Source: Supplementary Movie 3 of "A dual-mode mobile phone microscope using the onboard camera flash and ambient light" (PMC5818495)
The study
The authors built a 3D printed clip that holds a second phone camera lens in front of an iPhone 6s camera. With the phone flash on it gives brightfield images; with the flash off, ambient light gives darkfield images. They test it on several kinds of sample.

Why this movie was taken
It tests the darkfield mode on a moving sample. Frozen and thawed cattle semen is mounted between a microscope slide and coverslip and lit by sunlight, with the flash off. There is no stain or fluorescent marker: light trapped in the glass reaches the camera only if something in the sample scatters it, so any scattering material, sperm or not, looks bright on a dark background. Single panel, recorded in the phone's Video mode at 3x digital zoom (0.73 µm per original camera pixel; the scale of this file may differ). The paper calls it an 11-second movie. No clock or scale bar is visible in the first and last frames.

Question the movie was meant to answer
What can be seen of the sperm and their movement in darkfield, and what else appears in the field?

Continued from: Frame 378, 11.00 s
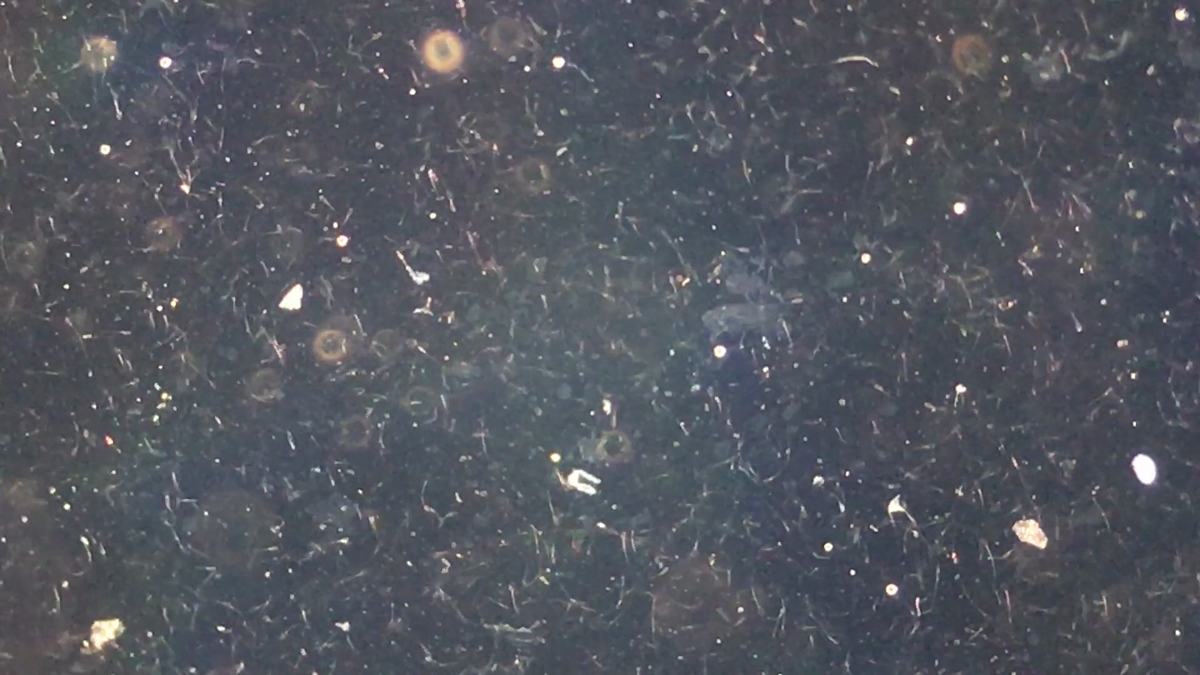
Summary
Dynein-driven flagellar bending propels the living bull sperm, while freeze-thawing typically leaves others damaged. Throughout the 11 s many threads, most likely sperm, swim along smooth, gently curving paths with no common heading, at about four round-body widths per second. Their speed is the same at the end as at the start and nearly as many are moving, consistent with continuing ATP supply. They rock from side to side at roughly 12-15 cycles per second, as a beating tail would make them.

Other threads stay unchanged, including the bright arc, the club-shaped thread, the hooked thread and a bright-headed cell at left; they are probably dead, immotile or stuck. The star-like cluster is mostly such cells: its short arms do not beat, and a bright-ended thread drifts into its core at about 2.6 s and becomes its long arm. A group below the triangular fragment meets by 8.52 s and stays together, with a live tail apparently beating beside it from about 9.5 s.

Suspended bodies move in bursts, reverse (2.77 s) and part from neighbours (7.76 s), as expected if sperm push or stir them. In two cases the sperm is visible at the body as it moves (about 3.8 s and 7.8-8.2 s). From start to end, most bodies also shifted right while angular fragments stayed fixed, so slow drift adds to this.

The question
The movie answers it well for motion and less well for structure. Darkfield without stain shows many thread-like sperm, separates swimmers from stationary cells, and lets individual swimmers be followed, some for several seconds. Broad heads and thin tails are often recognisable, and a rolling head flashes (10.39 s); the midpiece is not separable. The side-to-side rate is readable but sits close to the image-rate limit, so a true rate near 20 Hz would look the same.

The field also contains fixed angular fragments, a large bright oval, small round suspended bodies, fine granules, a soft fragment that slowly turns, and hazy discs and rings, probably out-of-focus scatterers. Their composition is unknown. Stillness does not prove death.

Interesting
1. Sperm may stick to debris. From about 9.5 s a sperm lies end-on to the soft fragment right of the triangular one, head outward, and turns with it to the end. The small pointed fragment at lower right has threads under it from the first image, which change angle later. Dead cells drifting in could look the same. Confidence is low to moderate. Longer tracking with added clean beads, comparing motile and killed sperm, would test it.

2. Suspended bodies travel unequally. One right of centre and one at lower right move about three and a half widths, several others about two or more, whereas one at upper left ends near its start, and the one above the triangular fragment stops altogether by about 10 s, probably stuck to the glass. Sperm stirring on top of drift, depth and wall drag could all contribute. Confidence is high for the inequality, low for the cause. Beads in a sealed chamber with live, immobilised and no sperm would separate these.

3. A phone video may carry a beat readout. Swimmers share a side-to-side rhythm near 12-15 per second that is only weakly present in slow objects; sex-sorted bull sperm in other work cross their path about 12 times a second, with flagella beating near 25 Hz in some cells [PMC6199306]. Confidence is high for the rhythm, moderate for its true rate. Recording the same sample at a higher frame rate would show whether it is read too low.

